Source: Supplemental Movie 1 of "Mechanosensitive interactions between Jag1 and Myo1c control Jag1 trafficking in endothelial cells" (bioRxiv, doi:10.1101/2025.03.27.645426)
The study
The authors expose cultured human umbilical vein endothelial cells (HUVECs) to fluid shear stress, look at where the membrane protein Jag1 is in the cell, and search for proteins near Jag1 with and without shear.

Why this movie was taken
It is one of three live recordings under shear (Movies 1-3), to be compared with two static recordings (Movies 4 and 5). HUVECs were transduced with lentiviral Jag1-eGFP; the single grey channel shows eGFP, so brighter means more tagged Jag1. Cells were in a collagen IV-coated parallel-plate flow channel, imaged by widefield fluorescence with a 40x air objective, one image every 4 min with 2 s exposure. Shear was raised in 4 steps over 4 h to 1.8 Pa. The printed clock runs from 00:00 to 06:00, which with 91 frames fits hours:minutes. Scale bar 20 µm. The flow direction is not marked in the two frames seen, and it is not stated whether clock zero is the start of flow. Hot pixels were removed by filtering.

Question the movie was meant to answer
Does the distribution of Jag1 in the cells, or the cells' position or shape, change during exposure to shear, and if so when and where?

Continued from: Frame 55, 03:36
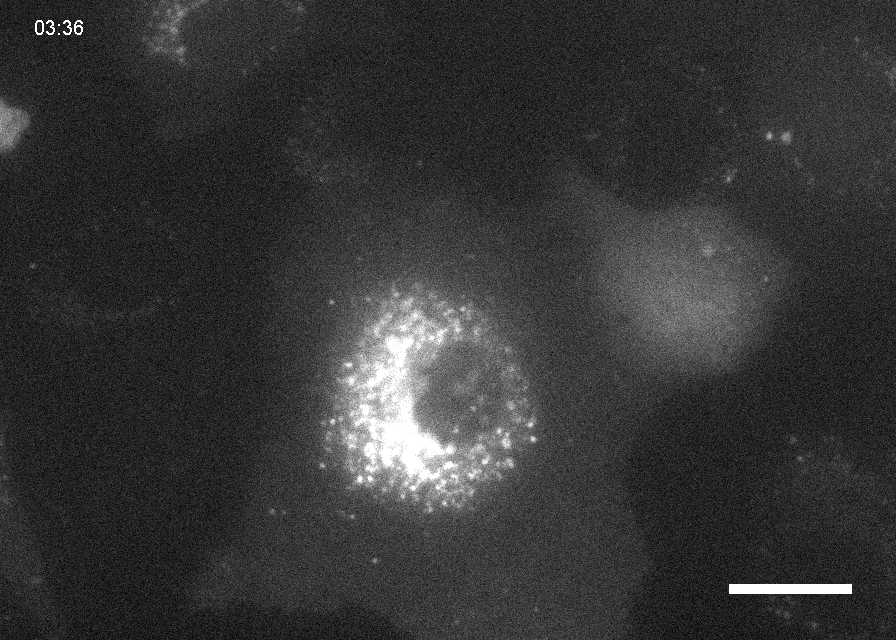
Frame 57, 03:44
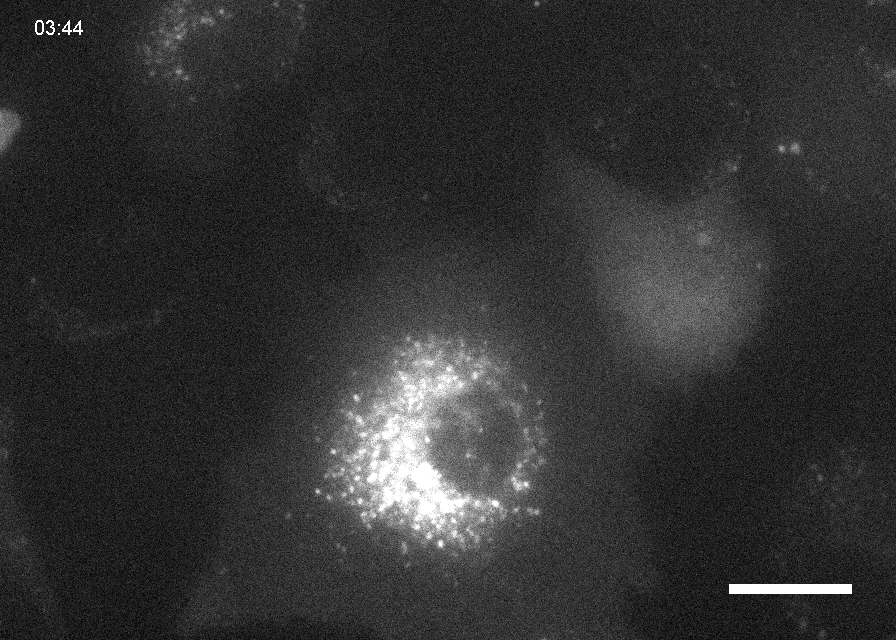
The central HUVEC is carrying its nucleus and Jag1 pool faster downstream, with its rear retracting at the same pace. The nucleus advances about 8 µm in two similar steps, peaking near 1 µm/min, against 2–3 µm the same way for several surrounding structures and about 2 µm the opposite way for the tapered neighbour's vesicle. Drift can account for little of this, so cytoskeletal forces on the nucleus and attached organelles are likely. The upstream margin draws in about 9 µm, consistent with actomyosin contraction and adhesion release. The visible part of the lamella spreads only about 3–5 µm, so the cell body is catching up with its front.

Vesicles remain sparse on the neighbour-facing side of the nucleus, apart from one small cluster. The pool fans out on the flank away from the gap, while its share on the lamella side keeps falling, so it is now more lateral than leading. Few puncta lie ahead of the pool, so inward traffic remains low.

The tapered neighbour draws in its far corner by about 4 µm. Neither its interface nor the visible front shows Jag1 enrichment.

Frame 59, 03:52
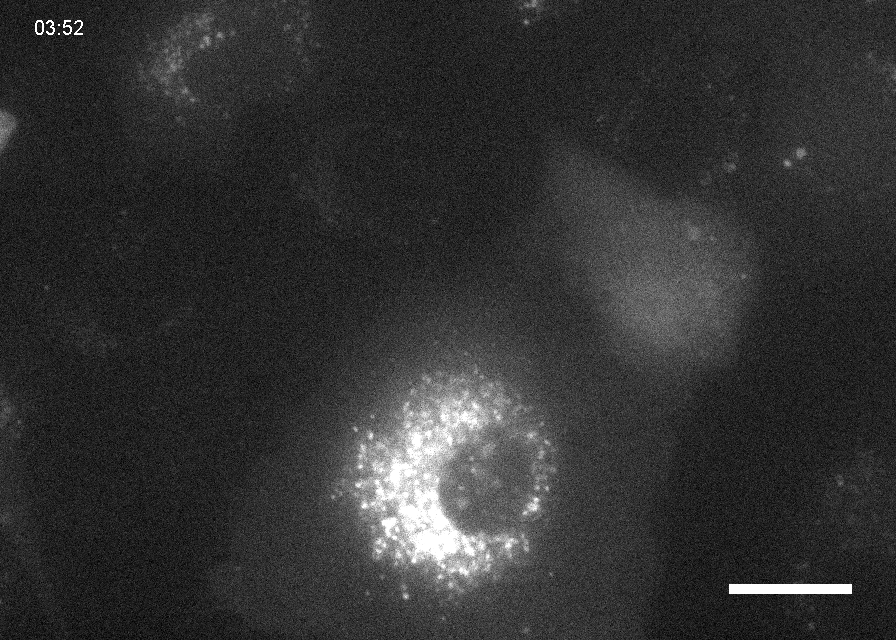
The central HUVEC keeps crawling as a unit, but its far front corner has begun to pull back. The nucleus advances about 6 µm, slightly more in the second step than the first. Several nearby structures shift 2–4 µm the same way, while the tapered neighbour's vesicle moves about 2 µm the opposite way. Drift alone therefore cannot explain the advance, though it may contribute.

The front corner away from the neighbour blunts and withdraws roughly 4–7 µm, while the bay next to it fills and the neighbour-facing flank spreads a few micrometres. Protrusion is probably being redistributed, with local actomyosin contraction at the corner.

The Jag1 pool draws in by several micrometres on its outer side, away from the neighbour, and fits more closely around the nucleus. It now sits squarely beside the nucleus, heaviest on the flank away from the gap, with as much Jag1 on the upstream side as on the lamella side. Dynein-driven gathering is plausible, but retraction of that corner could also sweep vesicles inward. Few puncta lie ahead.

The tapered neighbour loses its far horn and its upper margin straightens by 03:52, continuing its retraction. Jag1 remains unenriched at the interface and at the visible front.

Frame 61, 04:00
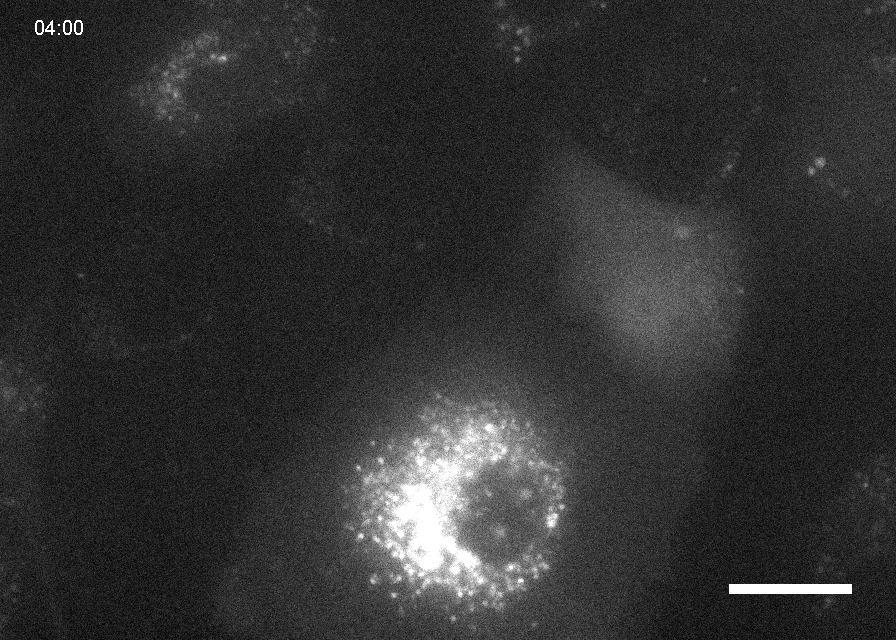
The central HUVEC keeps crawling, but its nucleus now slips partly away from the Jag1 pool rather than carrying it as a single unit. The nucleus advances about 5 µm toward the front and the open gap, in two similar steps. The pool's outer edge, on the flank away from the gap, barely shifts sideways, so the Jag1-filled zone there widens by roughly 3 µm. By 04:00 its densest part forms a compact patch on that flank, and the band between nucleus and lamella thins. An off-centre nucleus leaving the Golgi and microtubule-organising centre behind would explain this, though vesicle clustering could contribute; neither is labelled. In confluent HUVECs under flow the nucleus is likewise displaced downstream of the Golgi and microtubule-organising centre (PMC3798183).

The gap-side flank spreads about 4–6 µm, fitting actin-driven protrusion in the direction the nucleus is leaning. Surrounding structures move unevenly by up to several micrometres, while the tapered neighbour's vesicle moves about 2 µm the other way, so drift is at most partial. Jag1 now lies beside and slightly behind the nucleus, more of it upstream than toward the lamella, but neither the visible margin nor the neighbour interface is enriched.

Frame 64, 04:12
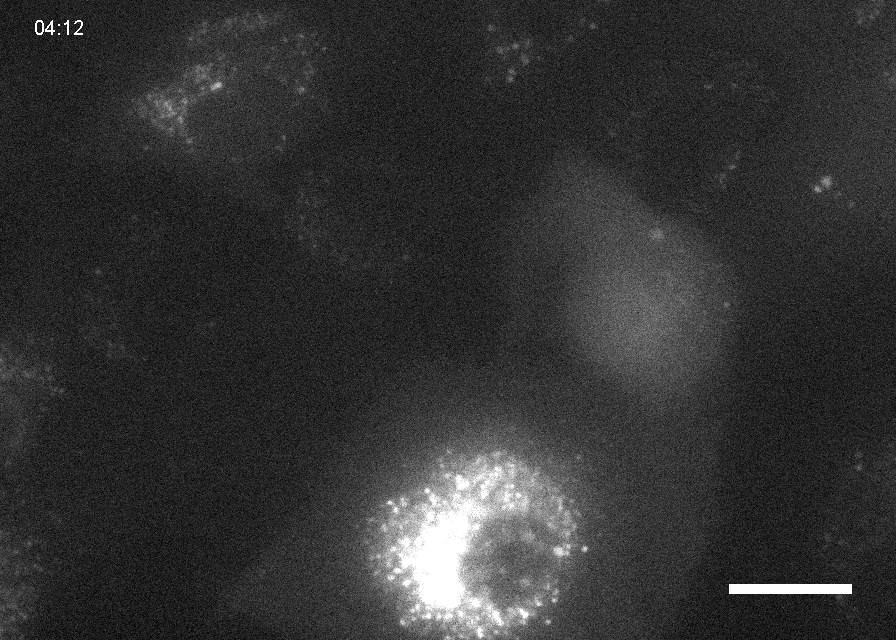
The central HUVEC crawls on at a steady pace, pulling its rear and Jag1 pool along. The nucleus advances about 7 µm in similar steps of 2–2.6 µm per 4 min. Nearby structures drift 3–5 µm the same way, so perhaps half of that is active translocation. The pool's outer edge now follows, and the band between it and the nucleus narrows by about 2 µm, so the slippage seen at 04:00 was brief. A tether through the cytoskeleton, which re-engages after a lag, would explain this. The densest Jag1 patch stays on the flank away from the gap and brightens against the nucleus by 04:08, either from vesicles gathering at a probable Golgi region or from local thickening or focus. More of the pool now lies upstream of the nucleus than toward the lamella.

The gap-side flank spreads about 5 µm while the upstream rear margin draws in by up to 10 µm to a straight oblique edge, consistent with protrusion paired with contraction. The tapered neighbour extends a thin sheet on its flank away from the gap, and its vesicle shifts about 3–4 µm that way, so it is probably redirecting its own protrusion. Jag1 remains unenriched at their interface.

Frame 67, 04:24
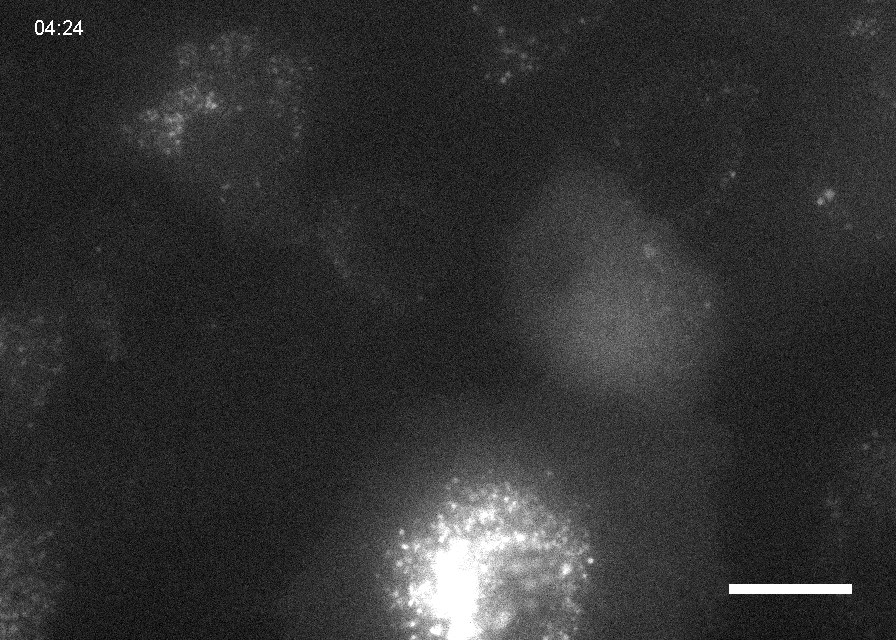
The central HUVEC keeps crawling, now by pulling in its trailing side corner. That corner, on the flank away from the gap, withdraws steadily by roughly 10 µm, probably through actomyosin contraction and adhesion release, although part of the cell now leaves the field. The gap-side flank spreads only 2–3 µm. The nucleus and Jag1 pool advance about 5 µm, but nearby structures shift up to 3 µm the same way, so drift may supply half.

The Jag1 pool's outer edge shifts about 2–3 µm toward the gap, narrowing its dense patch. From 04:16 vesicles and haze increasingly overlie the nucleus, and by 04:24 puncta line its rear rim. Probably the thickening cell body carries vesicles over the nucleus, though a focus change could contribute. Redistribution within the perinuclear pool is likelier than new surface delivery: the visible margins remain unenriched.

The tapered neighbour's thin sheet fills in as its opposite edge draws in by about 3 µm, supporting the redirected spreading I suggested. Its contact with the central cell still lacks visible Jag1 enrichment.

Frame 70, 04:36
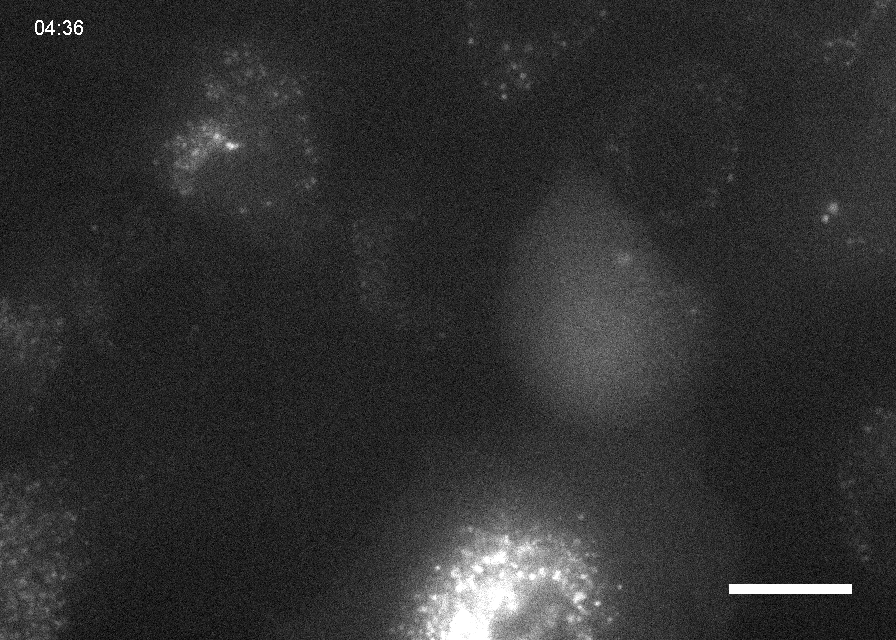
The central HUVEC keeps crawling out of the field, its nucleus and the visible Jag1 pool advancing together. The pool's rear rim moves about 7 µm forward in fairly even steps and shifts 3–4 µm toward the gap. The away-from-gap rear margin draws in while the gap-side flank spreads slightly, as expected from rear contraction paired with protrusion. Reference vesicles move only 0–2 µm, so drift contributes little. The nucleus reads darker again from 04:32, so the vesicles overlying it were probably transient or a focus effect. With the front hidden, Jag1 polarity there can no longer be judged.

The tapered neighbour follows, its near edge advancing about 4 µm as its gap-side flank draws in, making it teardrop-shaped; their interface stays unenriched.

A dimmer distant HUVEC moves about 5–6 µm downstream, and its Jag1 crescent condenses into a compact bright patch beside the nucleus by 04:32, probably Golgi-region gathering. This patch and the central cell's densest Jag1 lie on the same side of their nuclei, but that side faces across the flow rather than along it, so two cells give little evidence for a flow cue.

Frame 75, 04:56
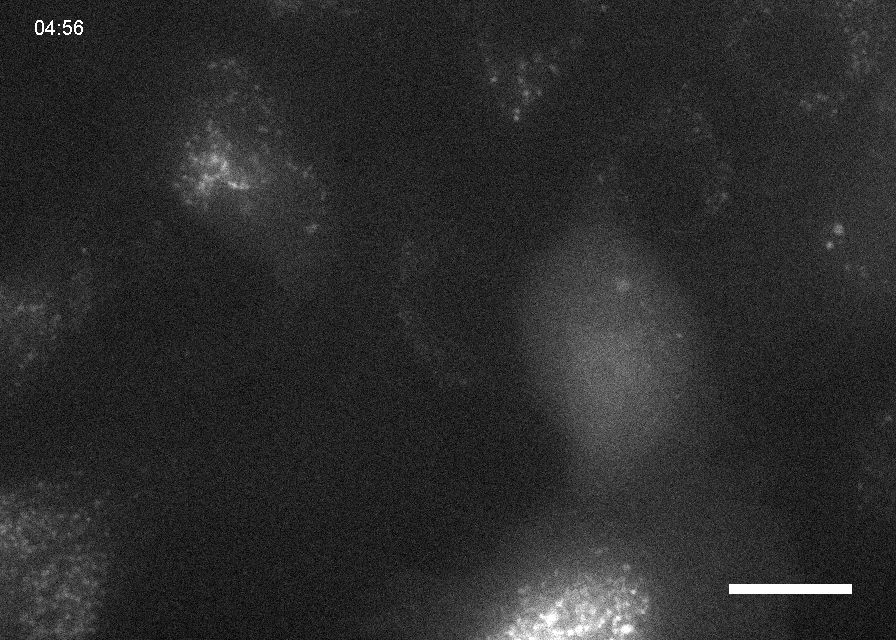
The HUVECs here are travelling in a broadly shared direction, along the presumed flow, and the tapered neighbour is pushing its body toward the central cell. Its near end advances about 10 µm and draws into a narrow tip by 04:56, while its far tip retracts roughly 6–7 µm and its flanks narrow. Actin-driven protrusion paired with rear contraction would explain this, and the near end now meets or overlaps the central cell's haze without visible Jag1 enrichment.

The central cell's visible Jag1 pool moves about 7–8 µm forward and a similar distance toward the gap. Its gap-side margin spreads while its opposite rear margin draws in. Reference vesicles shift 3–4 µm forward, so drift may supply up to half of the forward part. With the nucleus almost out of view, Jag1 polarity here is no longer readable.

The distant HUVEC extends a tapered corner downstream, and its Jag1 loosens from 04:40, then regathers by 04:52 as a broader, reticular cluster. The compact patch was therefore short-lived, though still compatible with Golgi remodelling. Shared downstream migration fits flow as a common cue, though one recording cannot exclude other cues.

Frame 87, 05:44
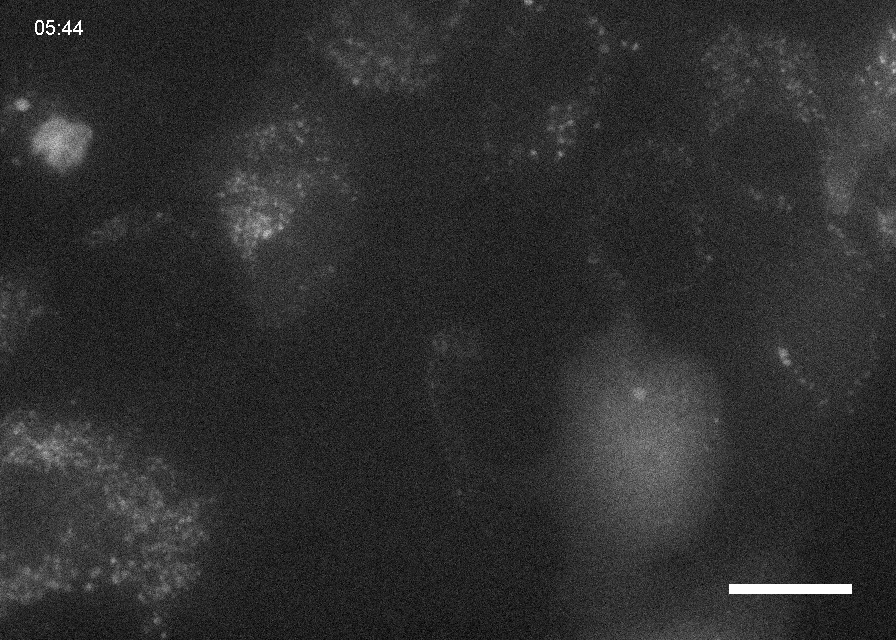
Most HUVECs here continue their collective advance downstream, with the tapered neighbour drawing in its rear faster than it extends its front. Its vesicle advances about 18 µm, its narrow tip blunts after 05:12, and its body compacts by roughly 10 µm, leaving a thin trailing strand. Actomyosin contraction with delayed rear release would explain this. It follows the central HUVEC, whose Jag1 pool leaves view by 05:44; their interface remains unenriched.

The distant HUVEC travels about 10 µm, its reticular Jag1 becoming a granular crescent on the upstream, trailing flank of its nucleus. In a faint cell between them, Jag1 also gathers at the trailing end from about 05:20. Both fit Golgi or endosomes left upstream of the nucleus, as reported for Golgi and the microtubule-organising centre in confluent HUVECs under flow (PMC3798183), but neither organelle is labelled.

A HUVEC entering from the side away from the gap advances roughly 18–20 µm across the flow and partly against it, its Jag1 surrounding a Jag1-poor, probably nuclear, area. Drift therefore cannot explain the collective movement, and not every cell follows the flow. A rounded body arriving after 05:28 also moves crosswise, so it is no clean flow tracer.

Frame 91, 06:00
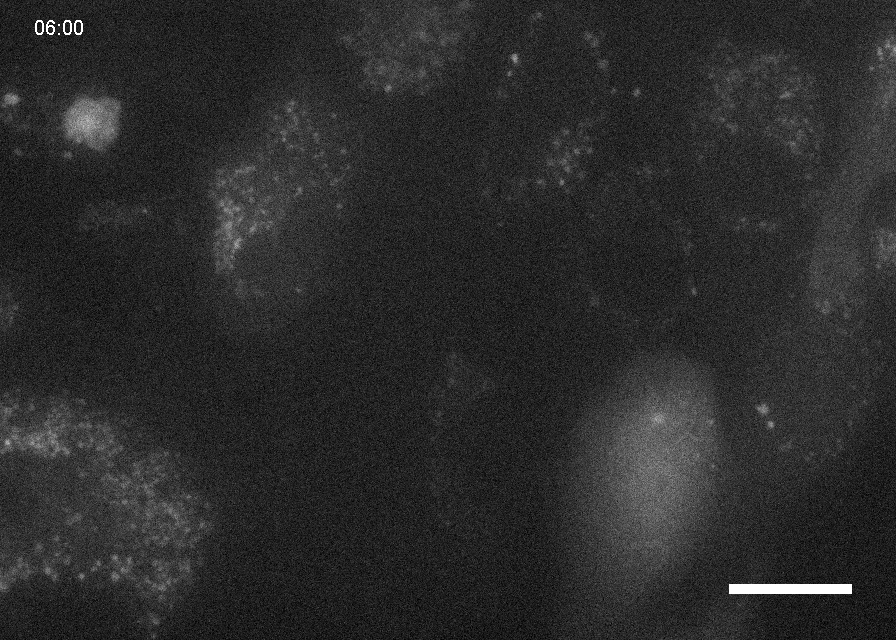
Most HUVECs are still advancing downstream as the movie ends, while the distant cell stretches its Jag1 pool around part of its nucleus. Its compact cluster spreads along the flank away from the gap into a longer band, densest there by 05:56–06:00, with more puncta upstream; Jag1 thus stays lateral and trailing, and the downstream part of the cell remains poor in it. The nucleus and its haze shift only a few micrometres, so sliding of the nucleus past Golgi or endosomes, or microtubule-based redistribution, could explain this.

The tapered neighbour releases its trailing strand by 05:52 and advances its vesicle about 4–5 µm, supporting delayed rear detachment. Beyond it, a HUVEC extends a broad process about 16 µm downstream, mostly after 05:48, probably by actin-driven protrusion. The cell that entered against the flow has nearly stalled, and the rounded body creeps about 5 µm crosswise.

Across the recording, the central cell's Jag1 moved mainly within the perinuclear pool, but its downstream margin also stayed brighter than its upstream one from 00:40 until it left view near 03:20. Migration and reshaping are clear and follow the presumed flow after about 02:00; the movie alone cannot show that shear causes them.

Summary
Endothelial cells make Jag1 in the ER-Golgi, send it to the surface to bind Notch, and recover it by endocytosis. In this movie the central HUVEC keeps most of its visible Jag1-eGFP in a granular pool beside the nucleus, while the thin periphery carries a dimmer haze. The supplement gives top to bottom for the shear movies, taken here as the flow direction.

From 00:00 to about 01:08 the nucleus and pool move together about 20 µm upstream, and many neighbours move the same way unevenly, so drift may contribute. The pool settles on the nucleus's downstream side by 00:40, and the downstream margin brightens. Between 01:08 and 02:40 this margin ruffles and widens into a lamella, and Jag1 puncta travel slowly inward from it to join the pool. From about 01:48 the cell reverses course and crawls downstream. Between 02:28 and 04:12 its nucleus advances roughly 60 µm, of which about 10 µm may be drift. The nucleus first gains 10 µm or so on its own rear (about 02:30–03:04), then the rear follows. Protrusion and withdrawal fit actin-driven spreading paired with actomyosin contraction.

As the cell speeds up, the pool swings from the lamella side (02:28) to the flank away from the gap (03:16–03:52), then slightly behind the nucleus (04:00–04:12), and leaves view before 05:44. A dim neighbour rounds up, blebs and is swept downstream at 01:16–01:44. Most remaining HUVECs also advance downstream, but one moves across and partly against the flow.

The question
The movie answers largely. Jag1 changes its distribution in two ways. The perinuclear pool turns downstream by 00:40, before the cell starts migrating downstream, and later turns lateral. The margin also becomes asymmetric: upstream and downstream edges are equally bright at 00:00–00:28, then the downstream edge is about 1.3–1.8 times brighter from 00:40 and about twice as bright at 02:28–03:16, until it leaves view near 03:20. Sharp bright lines within it come and go like ruffles, so thicker or folded membrane may account for part or all of this. Cell interfaces show no visible enrichment.

Position and shape clearly change, without lasting elongation of the central cell. The other two shear recordings also contain cells with a Jag1-bright downstream tip, and the field of one moves steadily downstream after about 2 h, as here. The two static recordings show no sustained shared direction, and their bright cells have fairly even margins. That supports shear as the cue, but with few cells and an unknown flow onset it is not proof.

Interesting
1. The central cell's perinuclear Jag1 signal rises by at least half from 00:00 to 03:28, with coarser puncta, while the tapered neighbour does not brighten; clipped pixels make this a lower bound. Internalisation, rising expression (shear raises Jag1 in endothelium, PMC13440619), cell thickening or focus could explain it; I am fairly sure of the brightening, unsure of the cause. Surface labelling of Jag1, a volume marker and endocytosis inhibitors, with and without flow, would separate them and also test the margin asymmetry.

2. Jag1 puncta move inward from the ruffling margin at about 0.5–1 µm/min and become sparse as ruffling subsides after 03:04. This suggests macropinocytic or endocytic recovery of Jag1, with moderate confidence. Dextran uptake, Rab5 labelling and actin inhibitors would test it.

3. The tapered neighbour shows mostly diffuse eGFP with few puncta. It could have a different Jag1 state, such as more surface protein or cleaved, tag-bearing fragments, or simply be thick and out of focus. Confidence is low. Confocal stacks and staining of the Jag1 extracellular domain, plus blots for free eGFP or fragments, would help.

